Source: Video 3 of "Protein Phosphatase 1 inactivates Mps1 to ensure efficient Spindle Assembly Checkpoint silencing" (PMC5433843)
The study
The authors use cultured Drosophila S2 cells to ask how the spindle assembly checkpoint, which holds back anaphase until chromosomes are attached to spindle microtubules, is switched off. They focus on the checkpoint kinase Mps1 and the phosphatase PP1 (PP1-87B in flies), using RNAi, live imaging and biochemistry.

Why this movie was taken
It is one of three matched live recordings: control cells, cells depleted of PP1-87B, and cells depleted of both PP1-87B and Mps1. This one is the double depletion. The cell expresses mCherry-α-Tubulin (red, microtubules) and Mad1-EGFP (green, a checkpoint protein, expressed from the Mad1 promoter). Single merged panel; spinning disk confocal, each frame a maximum-intensity projection, one frame every 60 s. The printed clock is in minutes, with 0 at nuclear envelope breakdown, and runs from -9 to 19 min. No scale bar is given.

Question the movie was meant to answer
When both PP1-87B and Mps1 are depleted, how does the cell progress through mitosis, with what timing, and where is Mad1 over that time?

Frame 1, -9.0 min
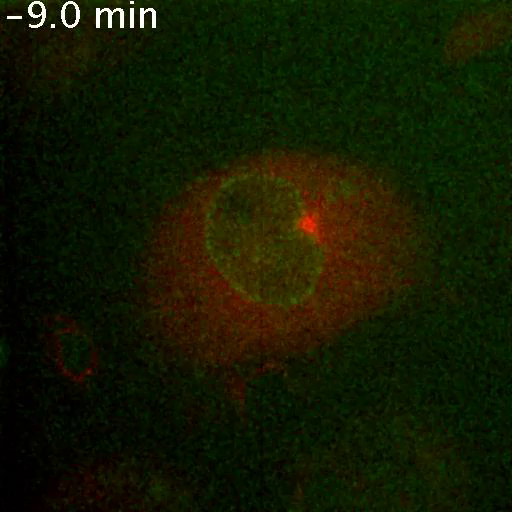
This S2 cell is still before mitotic entry proper, probably in late G2 or early prophase, with its nuclear envelope intact. Tubulin is kept out of the nucleus, and Mad1 traces the nuclear rim, with a weaker haze inside. In other work, interphase Mad1 docks at nuclear pores through the basket protein Megator/Tpr, and Drosophila Mad1 is also found in the nucleoplasm (PMC6223205), which fits this rim and haze. No kinetochore-like Mad1 spots stand out. One compact tubulin focus sits in a notch of the nucleus, most likely a centrosome already nucleating microtubules; no second focus is visible, so its partner is either inactive or unresolved from it. No spindle has formed.

After envelope breakdown, Mad1 normally moves to unattached kinetochores, where with Mad2 it catalyses assembly of the complex that inhibits APC/C and so preserves cyclin B and securin. Mps1 drives this by phosphorylating kinetochore and checkpoint proteins. As microtubules attach, Mad1 is stripped away and phosphatases reverse the phosphorylation, allowing anaphase. Mps1 also activates itself by phosphorylating its own activation loop, so a phosphatase such as PP1 could silence the checkpoint by acting on the kinase, its substrates, or both.

Removing PP1-87B should hinder silencing; removing Mps1 too asks whether any such delay depends on the kinase. The readouts are Mad1's location and the time from envelope breakdown to anaphase.

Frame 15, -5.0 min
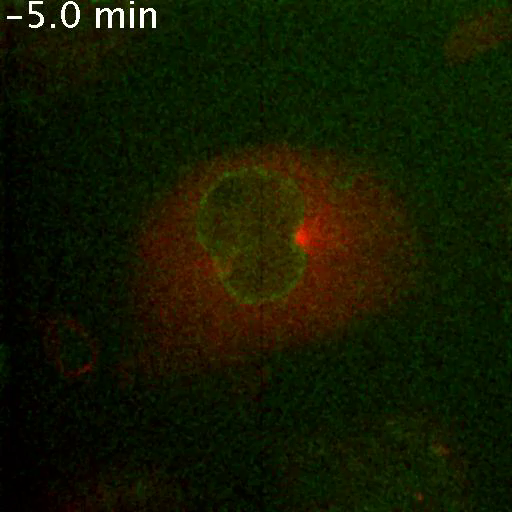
The cell is still in its run-up to envelope breakdown, with the nuclear barrier intact: tubulin remains largely excluded from the nucleus and Mad1 still outlines a continuous rim. Mad1's persistence there suggests the pore baskets have not yet come apart, and no distinct kinetochore spots have appeared.

The microtubule array is pressing on or reorganising around the nucleus. The centrosomal focus stays single and seated in its notch, while a broader tubulin haze now spreads from it into the cytoplasm, probably a modestly growing aster as the centrosome matures. On the opposite side a second indentation forms from about -8 to -7 min and persists, with faint tubulin signal in it, giving the nucleus two lobes. Microtubules probably push into the envelope here; a weak second organising centre is possible, but no compact focus supports it.

The checkpoint cannot yet be judged, since its kinetochore signalling is read after breakdown.

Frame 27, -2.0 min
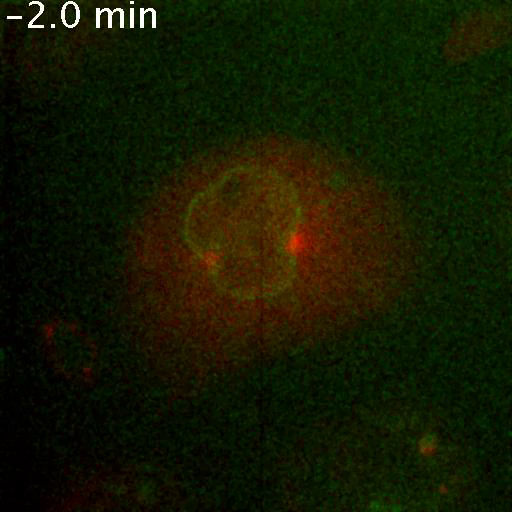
The cell is setting up two spindle poles while its nuclear barrier begins to fail. A second compact tubulin focus appears between -3 and -2 min in the notch opposite the first. This supports the weak second organising centre I had left open. It was not seen splitting from the bright focus and crossing the nucleus, so it was probably a second centrosome already there, which has begun nucleating microtubules as it matured. It remains weaker than its partner.

In the same minute, tubulin signal inside the nucleus rises by roughly a third and its exclusion blurs, while Mad1's rim thins and dims, most clearly around the smaller lobe. Pore complexes are probably coming apart, letting soluble tubulin leak in and freeing Mad1 from the baskets. In other Drosophila cells the envelope becomes permeable before it is fully dismantled, which fits a clock zero still two minutes away.

The released Mad1 looks diffuse, with no clear kinetochore spots yet.

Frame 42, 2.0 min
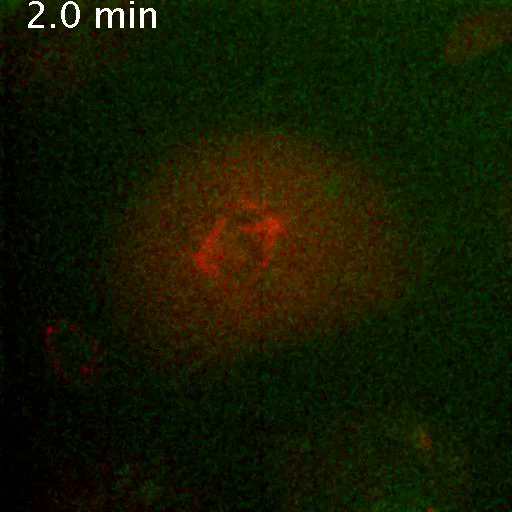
The cell has dismantled its nuclear barrier and begun building a bipolar spindle. Mad1's rim becomes patchy at -1 min and is gone by 0, leaving a brief haze over the former nucleus that then evens out through the cell. The two asters draw slightly closer as the envelope gives way. From 1 min their microtubules gather into thick bundles reaching into the nuclear space, and by 2 min two splayed half-spindles face each other around a tubulin-poor centre, where the unlabelled chromosomes probably lie. The once weaker pole now carries a comparable array, supporting its identity as a second centrosome.

Mad1 still forms no distinct kinetochore spots, though many kinetochores should be unattached this early. This fits loss of Mps1, which other work shows promotes Mad1 recruitment, and suggests that removing PP1-87B does not restore it. The signal is dim, so weak binding could be missed. No anaphase has begun, so checkpoint timing remains open.

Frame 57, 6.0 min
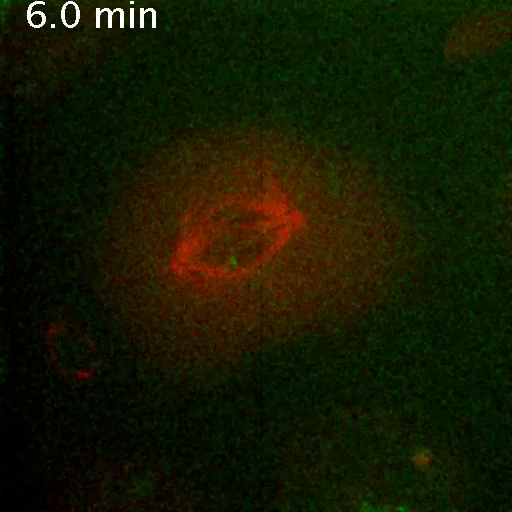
The cell is assembling its spindle in prometaphase. The two half-spindles meet into one fusiform array by about 4 min, as bundles arch around the tubulin-poor centre where chromosomes probably lie. The poles then sharpen and move steadily apart, reaching roughly one and a half times their 2-min separation. Microtubule growth and sliding by kinesin-5 (Klp61F) probably drive this, with minus-end motors focusing the poles. It does not look like anaphase: the central region is still enclosed by bundles, and no tubulin-poor masses have split toward the poles.

Mad1 stays diffuse through 5 min, then a small distinct spot appears at 6 min inside the spindle, near the edge of the chromosome region. It is probably one kinetochore lacking proper attachment, which would weaken my reading that Mad1 recruitment is absent: residual Mps1 or an Mps1-independent route could load some. One frame cannot exclude a non-kinetochore aggregate, so its persistence matters.

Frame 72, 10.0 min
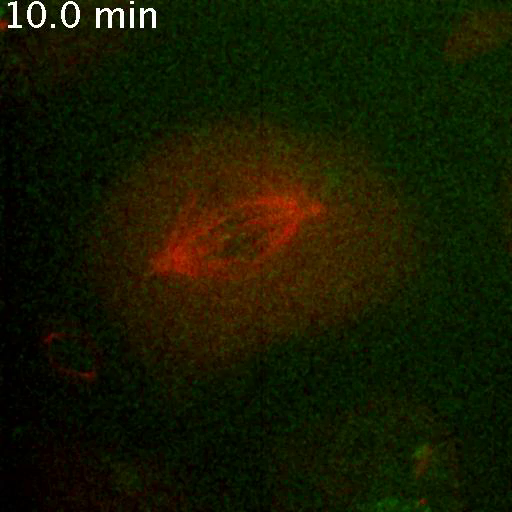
The spindle is stretching and slimming, which takes the cell into late prometaphase or metaphase, possibly to the brink of anaphase. Its poles move apart through most of the interval, ending roughly 30% farther apart than at 6 min, and the lateral bundles draw in around a narrowing tubulin-poor centre. Sliding of antiparallel microtubules probably continues to drive this, while tubulin concentrated in the two half-spindles suggests maturing kinetochore fibres. Early anaphase could also elongate the spindle, but no two separated tubulin-poor masses or central spindle are evident. With the chromosomes unlabelled, I cannot time onset here.

The distinct Mad1 spot drops to a faint trace at about the same place at 7 min, joined by a second faint speck across the chromosome region. One or two such specks remain there at 8, 9 and 10 min, just above noise but not matched in the surrounding cytoplasm. Most are probably kinetochores holding a little Mad1, through residual Mps1 or an Mps1-independent route, although no single one can be told from noise or an aggregate. Most Mad1 is otherwise diffuse, so any kinetochore platform for checkpoint signalling is sparse and weak.

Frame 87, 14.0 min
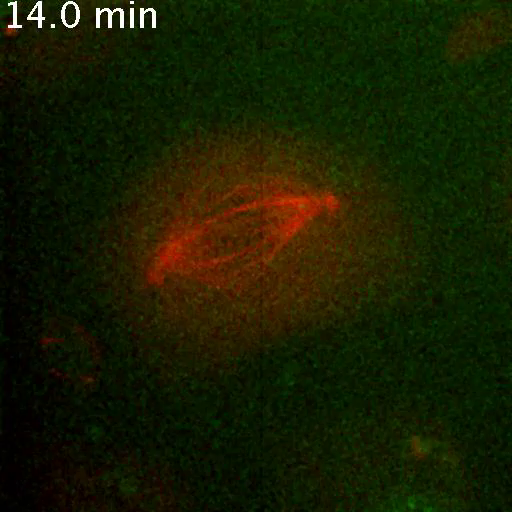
The cell probably leaves metaphase and enters early anaphase during this interval, although unlabelled chromosomes keep this tentative. Its poles hold almost constant separation from 10 to 12 min, then move about 13% farther apart by 14 min. This pause followed by renewed stretching fits a metaphase plateau ending as APC/C triggers cyclin B and securin destruction, better than the earlier steady lengthening did.

The spindle's architecture changes in step. The tubulin-poor centre is still deep at 13 min; by 14 min it begins to fill as long, thin bundles run nearly pole to pole, suggesting that interpolar microtubules are becoming prominent as chromosomes begin to clear. Late metaphase elongation could look similar, since no separated chromosome masses or compact midzone is yet clear.

Mad1's faint specks continue in the chromosome region at 10 and 11 min, then are no longer detectable there at 12 to 14 min; a lone speck at 14 min lies on one half-spindle near its pole. Attachment of the last kinetochores may have shed this small pool just before onset, though signals so near noise cannot prove it. If onset is near 13 to 14 min, the cell is progressing with only traces of Mad1 at kinetochores; only comparison with the matched movies can show whether removing Mps1 relieved a delay.

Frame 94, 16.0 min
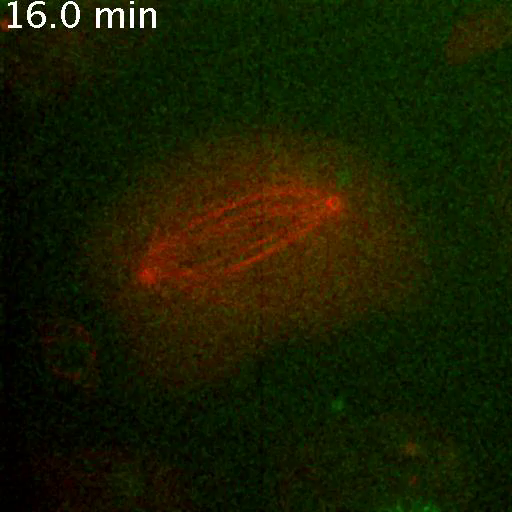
The cell is now in anaphase, which strengthens the tentative reading at 14 min. The dense half-spindles, still prominent at 14 min, retreat toward the poles at 15 min and have largely disappeared by 16 min, leaving compact poles. This is what shortening kinetochore fibres would produce as they draw chromatids poleward by losing tubulin at their ends, with falling Cdk1 activity probably permitting it.

Meanwhile, long, nearly parallel bundles fill the formerly tubulin-poor centre, probably interpolar microtubules beginning to organise a central spindle where chromosomes have cleared. The poles separate only about 4% more, mostly by 15 min, so this phase looks dominated by fibre shortening rather than elongation. No compact midzone or furrow is evident, and chromatid separation remains inferred.

Onset therefore probably falls around 13 to 14 min. That is early: in other work S2 spindles typically hold a steady length for about 35 min before elongating in anaphase (PMC3080273). The cell thus shows no sign of an anaphase delay despite PP1-87B depletion, as expected if the checkpoint is not working without Mps1. Mad1 stays diffuse, with no kinetochore-like spots; a faint patch beside one pole has sat there since before envelope breakdown, outside the spindle that has now grown toward it.

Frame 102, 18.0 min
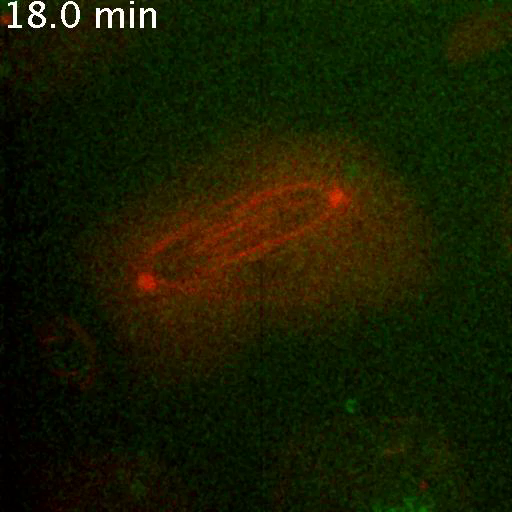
The cell is moving through mid to late anaphase. Tubulin-poor pockets now lie just inside the poles, clearest beside one of them and enclosed by lateral bundles, while inner bundles concentrate between them and stop short of the poles. The pockets are probably the chromatid masses drawn poleward, which supports the separation I had only inferred. The inner bundles are probably interpolar microtubules consolidating into a central spindle, with their minus ends no longer anchored at the poles.

The spindle slims while its poles separate only about 5% more, mostly by 17 min, so antiparallel sliding adds modest elongation. The midzone is still loose, with no clear furrow.

Mad1 remains diffuse, without kinetochore-like spots or a returning nuclear rim. The faint patch beside one pole persists outside the spindle and is probably an unrelated aggregate. Progression this far confirms that the cell has exited the checkpoint-controlled stage, but not why.

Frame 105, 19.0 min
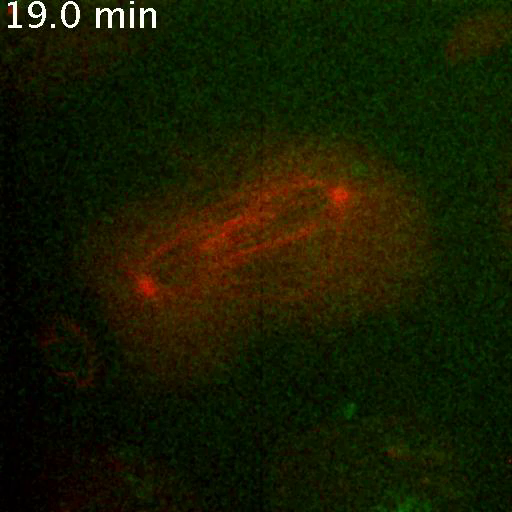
The cell is consolidating its central spindle in late anaphase. The inner bundles thicken midway between the poles, while the lateral bundles thin toward the poles; one that reached its pole at 18 min now stops short of it. Interpolar microtubules are probably being bundled where their plus ends overlap, as pole-proximal polymer is lost. In other Drosophila cells, Feo/PRC1 and the centralspindlin kinesin Pavarotti do this once Cdk1 activity falls. Tubulin-poor pockets are now apparent inside both poles, strengthening the inference that two chromatid masses have separated. Pole separation grows only about 3%, near the measurement error. No furrow has formed, so cytokinesis is not recorded.

Mad1 remains diffuse, with no kinetochore spots or re-forming nuclear rim. This doubly depleted cell therefore reached anaphase roughly 13 to 14 min after envelope breakdown with only a few faint Mad1 specks at its chromosomes. In the matched movies, the control cell loads bright Mad1 on many kinetochores within 1 to 2 min and enters anaphase at about 36 to 37 min, and the PP1-87B-depleted cell still holds a metaphase spindle with Mad1 spots about two hours after breakdown. That fits Mps1 being needed for full Mad1 recruitment and for the delay caused by PP1-87B loss, but one cell per condition only illustrates it.

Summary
The checkpoint delays anaphase while unattached kinetochores hold Mad1 and catalyse an APC/C inhibitor. Mps1 promotes this; phosphatases help reverse it. Before breakdown, this cell keeps tubulin out of the nucleus and Mad1 on its rim, probably at pore baskets. A second tubulin focus joins the first at about -3 to -2 min as the barrier begins to leak, and the rim is gone by 0. Two half-spindles form by 2 min, join by about 4 min, then lengthen and slim until pole separation pauses at 10 to 12 min. The poles then move apart again. At 15 to 16 min the dense half-spindles shrink back, as kinetochore fibres would in anaphase. By 18 to 19 min, tubulin-poor pockets, probably chromatid masses, lie inside the poles and interpolar bundles gather between them. Mad1 is mostly diffuse after breakdown: one distinct spot at 6 min and a few faint specks until 11 min lie in the chromosome region, and are undetectable there at 12 to 14 min. Neither a furrow nor a re-forming Mad1 rim appears by 19 min.

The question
The cell builds a bipolar spindle and enters anaphase probably 13 to 14 min after envelope breakdown, and clearly by 16 min; unlabelled chromosomes limit the precision. Mad1 is at the nuclear rim from -9 to -1 min, then mostly diffuse, with no strong kinetochore pool at 2, 10 or 16 min. The matched movies give the contrast. The control cell has bright kinetochore Mad1 by 1 to 2 min and starts anaphase at about 36 to 37 min. The PP1-87B-depleted cell still has Mad1 spots on a metaphase spindle at about 121 min. Removing Mps1 as well therefore abolishes the arrest and most kinetochore Mad1 in the cells shown, so the delay appears to need Mps1. Anaphase even earlier than control suggests the checkpoint itself is lost. That limits the inference: any loss of the checkpoint could bypass the arrest, so this alone does not show that PP1-87B acts on Mps1. One cell per condition also needs repeats and confirmed knockdown.

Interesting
1. Mad1 leaves the rim by 0 min but barely gathers at kinetochores, whereas kinetochore spots in the matched control and PP1-87B-depleted cells outshine their earlier nuclear rim about two- to threefold. In other work, Mps1 phosphorylates Megator to free Mad1, so Mad1 may leave the pores still bound to Megator. Loss of docking sites on kinetochores could explain it equally well; the faint specks at 6 to 11 min suggest recruitment is not wholly abolished. The observation is fairly sure, the cause a guess. Test: co-image Megator and a kinetochore marker, and express phosphomimetic Megator.

2. The two centrosomes nucleate microtubules unequally: one focus is strong at -9 min, while its partner appears only at about -3 to -2 min. Both matched cells already show two strong foci well before breakdown. The partners may mature at different times, perhaps according to centriole age, though focal depth or cell-to-cell variation could contribute. Moderately sure. Test: image centriole and Cnn markers in many controls and each depletion.

3. Tubulin at one pole looks ring-like at 16 min but compact at 19 min. The pericentriolar material may be remodelling as Cdk1 activity falls. Low confidence, since this is one pole near the resolution limit. Test: faster, higher-resolution imaging of Cnn with tubulin through anaphase.

